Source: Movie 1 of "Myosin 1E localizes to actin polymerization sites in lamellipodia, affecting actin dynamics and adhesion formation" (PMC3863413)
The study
The authors express fluorescently tagged Myosin 1 proteins in cells, film them as they attach and spread, and ask where these membrane-binding, actin-based motors go in lamellipodia (thin, actin-rich sheets at the cell edge) and whether they matter for edge movement and cell-matrix adhesion.

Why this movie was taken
It follows full-length Myosin 1E over time in a live mouse embryonic fibroblast (RPTPα+/+) spreading on fibronectin-coated glass. Left panel, red: mApple-Myosin 1E. Middle panel, green: PM-GFP, a GFP anchored to the plasma membrane, co-expressed in the same cell as a control for the amount and shape of membrane. Right panel, grey: DIC view showing the cell contour. Spinning disk confocal, 60× lens, one frame every 2 s; the printed clock runs from 0 to 250 s. Scale bar 5 µm. No drug or knockdown is used here.

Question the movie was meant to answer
How is Myosin 1E distributed as the cell spreads, does this change with time, and does it differ from the membrane marker?

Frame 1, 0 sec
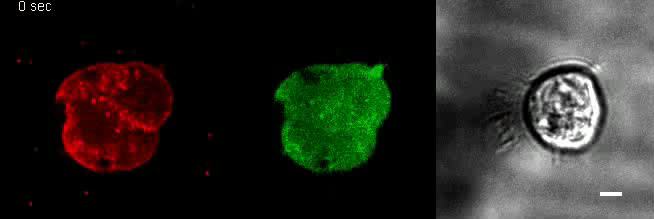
A fibroblast is settling onto fibronectin, where integrins bind the matrix and Arp2/3-driven actin assembly normally pushes thin lamellipodia outward. Myosin 1E is a single-headed motor that does not form filaments. Its head binds actin and its tail binds acidic phospholipids, while its long tail also carries an SH3 domain that recruits partner proteins. It could therefore link the advancing membrane to the actin beneath it, or to young adhesions. The movie tests whether it concentrates at particular sites as the edge moves, or simply follows membrane, which PM-GFP reports.

The cell is already attached and partly spread. Its body is still tall and round in DIC, but the fluorescent footprint is wider and lobed, with indentations between lobes, so thin sheets probably extend beyond the body. Faint ribbed structures in DIC on one side fit such a sheet.

Myosin 1E is already unevenly distributed: it lines much of the rim, forms scattered puncta, and runs in a band across the footprint between darker regions. PM-GFP is much more even and shows no matching rim or band, so extra membrane alone is unlikely to explain the pattern. The band might mark a former edge or a boundary between lobes, but one frame cannot show whether the rim is advancing.

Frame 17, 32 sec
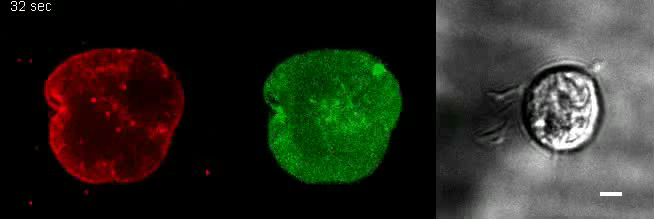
The fibroblast is now spreading fast on nearly all sides: its footprint edge advances about 2.5-3 µm in 32 s, roughly 5 µm/min, while the rounded body in DIC barely changes. The thin periphery is therefore growing, probably by Arp2/3-driven actin assembly as new integrin contacts form. The lobes merge as the sheet fills the indentation opposite the ruffles and a small gap near the rim. On the ruffled side, lobes curl around the remaining notch and nearly enclose it.

Myosin 1E stays at the rim as the rim moves, so it must be continually recruited or carried forward. It thins across much of the interior, and the band breaks into puncta as the adjoining indentation fills, favouring the earlier idea of a lobe boundary. Several central puncta hold position, but so do spots on the bare glass, and the sheet overruns one of those at about 12 s and leaves it visible beneath the cell. Some fixed puncta are therefore probably stuck material rather than anchored cell structures. PM-GFP spreads with the cell without a matching rim, so membrane amount alone still cannot explain Myosin 1E's edge enrichment.

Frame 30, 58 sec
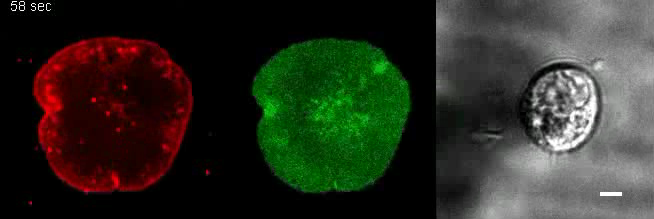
The fibroblast keeps spreading at roughly 4-6 µm/min, advancing about 2-2.5 µm on most sides. The lobes flanking the notch meet and seal the slit by about 44 s, leaving a shallow dent, while the nearby DIC ruffles shrink, probably as they flatten into the sheet or retract.

Myosin 1E resolves into a peripheral belt: a thin rim that stays with the moving edge and brightens slightly, plus increasingly distinct puncta just behind it. It fades from the inner sheet and the old band, so it probably leaves older regions as fresh protein is recruited to newly assembled actin near the edge. The puncta might be young adhesions, but no adhesion marker tests this.

Myosin 1E is brightest where the lobes met, and it also builds a short radial bar at a second small cleft, a quarter-turn round the edge. PM-GFP brightens at the notch and faintly at this second cleft, so folded or overlapping membrane contributes there; elsewhere the rim still lacks a PM-GFP match.

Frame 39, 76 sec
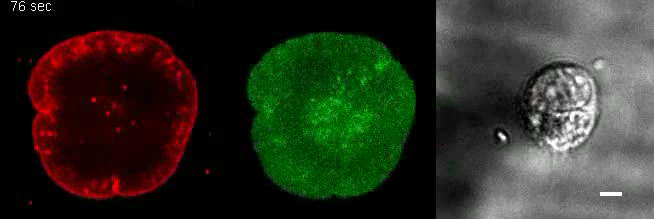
The fibroblast keeps extending its sheet on all sides, advancing about 1-1.5 µm in 18 s (roughly 4-5 µm/min), with little sign yet of slowing or retraction.

Myosin 1E now shows two behaviours. The thin rim travels with the membrane, while puncta behind it stay nearly in place as the edge moves on. The two brightest under the margin on the nuclear side of the cell match spots the sheet has overrun, so they say nothing about adhesion. Others have no counterpart on bare glass, such as a radial row distinct by about 64 s in the smaller lobe beside the notch. Puncta that form and stay put beneath an advancing edge suit young, matrix-coupled contacts, though endocytic sites or actin bundles remain possible. In this paper's TIRF movies of other cells, Myosin 1E is described as overlapping actin-rich spots and β3-integrin but not visibly paxillin, so any such contacts would be early ones.

The inner sheet loses more Myosin 1E, while PM-GFP fills it and becomes more granular centrally, perhaps on internal membranes. PM-GFP's bright patch at the notch fades, consistent with folded membrane flattening, yet Myosin 1E remains along that seam, so membrane amount explains it less well than before.

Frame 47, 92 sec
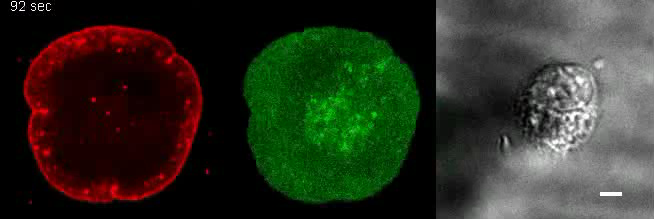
The fibroblast keeps spreading outward on every side without visible retraction, but more slowly: its edge gains about 1 µm in 16 s, roughly 3.5-4 µm/min. Rising membrane tension or adhesion drag could explain this, but the difference is small.

The Myosin 1E belt advances by turnover. The rim travels with the membrane and brightens by about a tenth, while puncta at the belt's inner margin fade in place at about the rate that new ones appear nearer the edge. Myosin 1E probably detaches there as the actin or contacts mature or disassemble. Adhesions could still persist without it, so this suggests a link to young structures rather than stable ones. The spots that do not fade inside the margin are ones the sheet overran on the glass.

At the notch, Myosin 1E condenses into a short radial bar, while PM-GFP has no matching bar, further weakening folded membrane as its explanation. A similar bar takes shape by about 84 s at a cleft on the far side of the cell. In DIC the body's thick dark outline is fading, so the body is probably starting to flatten, which could help bring the brightening central PM-GFP grains toward the imaged plane.

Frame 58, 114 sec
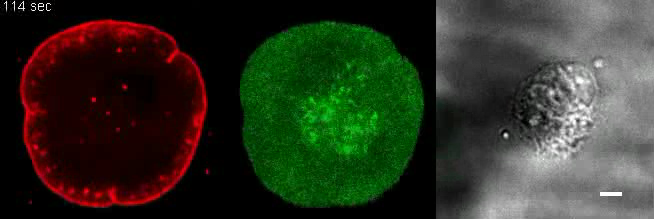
The fibroblast is still spreading on every side, gaining about 1-1.2 µm in 22 s (roughly 3 µm/min), so spreading has slowed a little more and nothing retracts.

Myosin 1E is accumulating at the leading membrane. The rim sharpens and brightens by roughly 15% as the edge slows, while the diffuse zone behind it breaks into smaller puncta and the inner sheet keeps dimming. PM-GFP at the edge does not rise, and fixed Myosin 1E spots do not brighten together, so neither extra membrane nor focus readily explains the gain. It fits recruitment at the newest actin, or slower release there, with loss from older areas. The bright punctum that stays fixed inside the margin on the nuclear side is one the sheet overran on the glass, so it is not an exception to this loss.

The radial bars now diverge. The one at the notch fades as its cleft flattens, while the bar at the far-side cleft becomes longer and sharper, so Myosin 1E there may depend on local edge shape or on actin between converging lobes. PM-GFP shows no clear matching bar and no rim, though thin folds could escape detection.

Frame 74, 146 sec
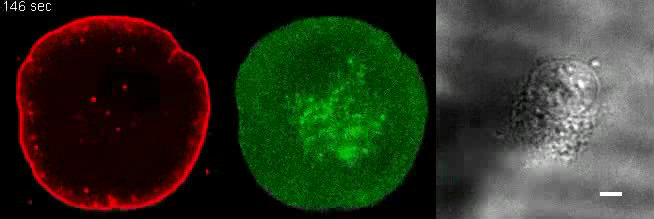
The fibroblast is still spreading, but clearly slower: most of its edge gains only about 1 µm in 32 s, near 2 µm/min, roughly half to two-thirds of the previous rate, and nothing retracts. Rising membrane tension or adhesion drag could now be limiting protrusion. The outline rounds as the notch and the small second cleft fill.

Myosin 1E keeps accumulating in a continuous rim despite this slowing, brightening by roughly another 15-20% while PM-GFP at the edge stays flat. Fast advance is therefore not needed to recruit or hold it there. The belt behind narrows as many puncta dim in place and new ones appear about half as often as before. If the puncta mark young contacts, fewer may be forming or acquiring Myosin 1E. The far-side bar persists at nearly its earlier length, and its cleft remains.

In DIC, a smooth round compartment, probably the nucleus, becomes clearer while granular cytoplasm spreads beside it. Central PM-GFP grains also spread and brighten, probably endosomal or Golgi membrane. The body is probably flattening, though a focus change could contribute.

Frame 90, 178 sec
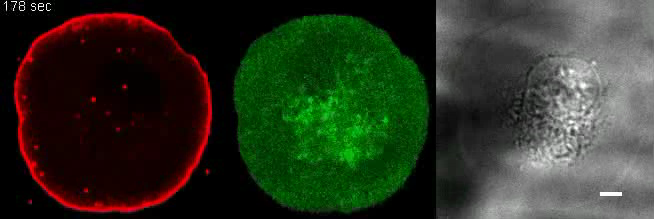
The fibroblast is nearing the end of isotropic spreading: most of its edge gains only about 0.3-0.7 µm in 32 s, near 0.7 µm/min, less than half the previous rate, without clear retraction. Rising membrane tension, adhesion drag or stronger retrograde actin flow could each be balancing polymerization. The far-side cleft does not catch up: it moves out by no more than about 0.3 µm and stays roughly 1 µm deep.

Myosin 1E's radial bar nevertheless dims there from about 152 s and is essentially gone by 178 s, leaving only rim. Because the indentation remains, edge shape alone cannot hold the bar; it probably needs actin or active protrusion between the lobes. Over the same interval most belt puncta fade in place and few replace them, so the belt and the bar are lost together as advance stalls.

Myosin 1E meanwhile keeps a bright, nearly continuous rim at its highest level so far, so its retention depends little on net advance; ongoing actin turnover at the membrane could sustain it. A few transient puncta remain, but most of the lasting spots, including the central ones, are compatible with material stuck beneath the cell. PM-GFP still lacks a rim.

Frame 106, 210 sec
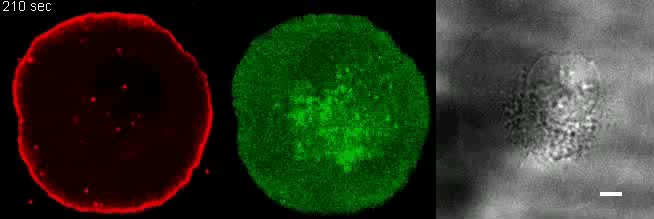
The fibroblast has almost stopped spreading: most of its edge gains only about 0.1-0.5 µm in 32 s, at or below 1 µm/min, without clear retraction. Actin polymerization is probably now nearly balanced by membrane tension, adhesion drag or retrograde flow. The shallow far-side cleft moves outward by up to about 0.5 µm, smoothing the outline a little.

Myosin 1E keeps its nearly continuous rim on this almost static edge, consistent with it being held by the membrane-actin interface rather than by net advance. Its accumulation has ended: the rim dims by a few per cent overall and becomes patchier, most obviously along the former far-side cleft. The belt has nearly gone, and its last patches and several transient puncta fade in place with few replacements. If they mark young contacts, either fewer contacts form or Myosin 1E leaves as they age. Bleaching could contribute, although the brightest stuck spots do not dim. PM-GFP still lacks a rim.

Myosin 1E's faint interior haze leaves a dark zone over the smooth DIC compartment, supporting its identity as the nucleus. PM-GFP grains remain clustered mostly beside it, as expected for Golgi or endosomal membrane.

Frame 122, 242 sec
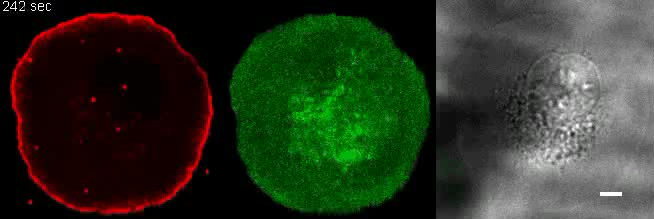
The fibroblast has essentially reached its full spread area: most of its edge moves 0.2 µm or less in 32 s. Only the margin beside the old notch creeps out by about 0.5 µm, near 1 µm/min, and there is no clear retraction. Actin assembly is probably balanced by tension, drag or retrograde flow, rather than stopped.

Myosin 1E still outlines almost the whole static edge, while PM-GFP has no rim, so retention there needs neither net advance nor extra membrane. The rim dims gradually, by roughly 5-10% over the interval, with no step at any one frame. DIC sharpness stays steady and the brightest stuck spots do not dim, so focus and bleaching are not obvious causes and slow Myosin 1E release is possible. Transient puncta near the far margin from the nucleus disappear and one beside it dims, leaving little of the belt. The brightest central spots persist unmoved, like those on bare glass.

Beside the nucleus, PM-GFP grains keep the oblique strip already present at the start of the interval, with small shifts among the grains, so internal membranes probably keep moving locally after the edge stalls.

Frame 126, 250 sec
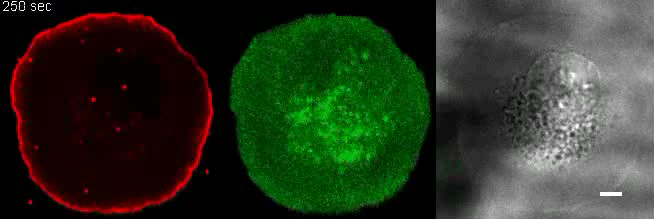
The fibroblast holds its full spread area: its edge shows no clear advance or retraction over these 8 s, too short a time to tell a stable balance of polymerization against tension and retrograde flow from a pause.

Myosin 1E still forms a narrow, nearly continuous rim, dimming by at most a few per cent, in line with its slow decline since about 200 s. The brightest central spots remain fixed, and no new belt forms behind the edge. Across the movie, Myosin 1E has gone from a weak, patchy rim with interior band and puncta, through a belt and cleft bars, to a rim that brightened nearly twofold as spreading slowed and is now almost all that is left. PM-GFP filled the sheet without ever forming such a rim. This suggests that Myosin 1E is held where membrane meets fresh actin, though neither actin nor adhesions are labelled here.

PM-GFP's oblique strip beside the nucleus persists, and some grains nearby sharpen or shift, consistent with mobile endosomal or Golgi membrane.

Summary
A fibroblast spreads when integrins grip fibronectin and actin assembly, normally Arp2/3-driven, pushes thin sheets outward. Myosin 1E can bridge actin and membrane. From 0 to about 76 s this cell spread quickly on almost all sides, first merging its lobes, at roughly 4.5-5.5 µm/min. It slowed to about 3 µm/min by 114 s, 2 µm/min by 146 s and 0.7 µm/min by 178 s, then almost stalled by 210-250 s without clear retraction. Its footprint widened from about 27 to 46 µm, roughly tripling in area. Polymerization was probably then balanced by membrane tension, adhesion drag or retrograde flow.

Myosin 1E began as a weak, patchy rim with an interior band and puncta. It progressively left the interior, formed a rim with a belt of puncta and cleft bars through 114 s, and accumulated at the rim mainly from about 76 to 146 s, as spreading slowed. Rim brightness rose nearly twofold, then slipped by about 15% between 178 and 250 s. Most belt puncta and the last prominent bar vanished between 146 and 178 s. PM-GFP filled the sheet throughout.

Several lasting spots, including ones inside the margins, match spots already on bare glass at 0 s and are probably stuck material. Only the transient belt puncta, lasting about half a minute, are candidates for cell structures.

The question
Myosin 1E concentrates at the cell edge gradually during spreading, and its distribution narrows with time, from a weak rim plus interior band and puncta (0 s), to rim plus belt (76 and 114 s), to a bright, nearly continuous thin rim (146 s onward). It differs from PM-GFP, whose edge signal does not rise and which labels central grains that Myosin 1E does not obviously share. Extra membrane therefore cannot easily explain the rim, and fixed spots do not brighten in step with it, so focus does not either.

The movie answers the distribution question clearly for this one cell. It does not show what the belt puncta are, because neither adhesions nor actin are labelled. In the paper's TIRF movies of other cells, Myosin 1E is described as overlapping actin-rich spots and β3-integrin but not visibly paxillin, which would fit early contacts. Nor does this movie show that Myosin 1E drives or restrains edge movement, because nothing is perturbed.

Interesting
Myosin 1E builds up at the rim while the edge slows (76-146 s) and largely stays after advance nearly stops (210-250 s). It may bind more, or leave more slowly, as tension rises, or be held by continuing actin turnover. I am confident of the accumulation and persistence, not the cause. Photobleaching the rim, or acutely inhibiting Arp2/3 while imaging actin, would test this.

Myosin 1E forms radial bars at clefts between lobes (58-146 s). One fades as its cleft flattens, but the far-side bar vanishes by 178 s although its cleft is still about 1 µm deep, just as belt puncta disappear and spreading stalls. Edge shape alone therefore does not hold them; they could mark actin bundles or actively converging edges. Confidence is moderate, and thin folds could escape PM-GFP. Actin co-imaging and spreading on patterned notches would help.

PM-GFP grains gather beside the presumed nucleus as the cell spreads (76-210 s). They may be endosomal or Golgi membrane, perhaps taken up from the surface or supplying it. Confidence is low, because the body appears to flatten and brings more of its contents into the imaged plane. Organelle markers, z-stacks and blocking endocytosis or exocytosis would separate these explanations.

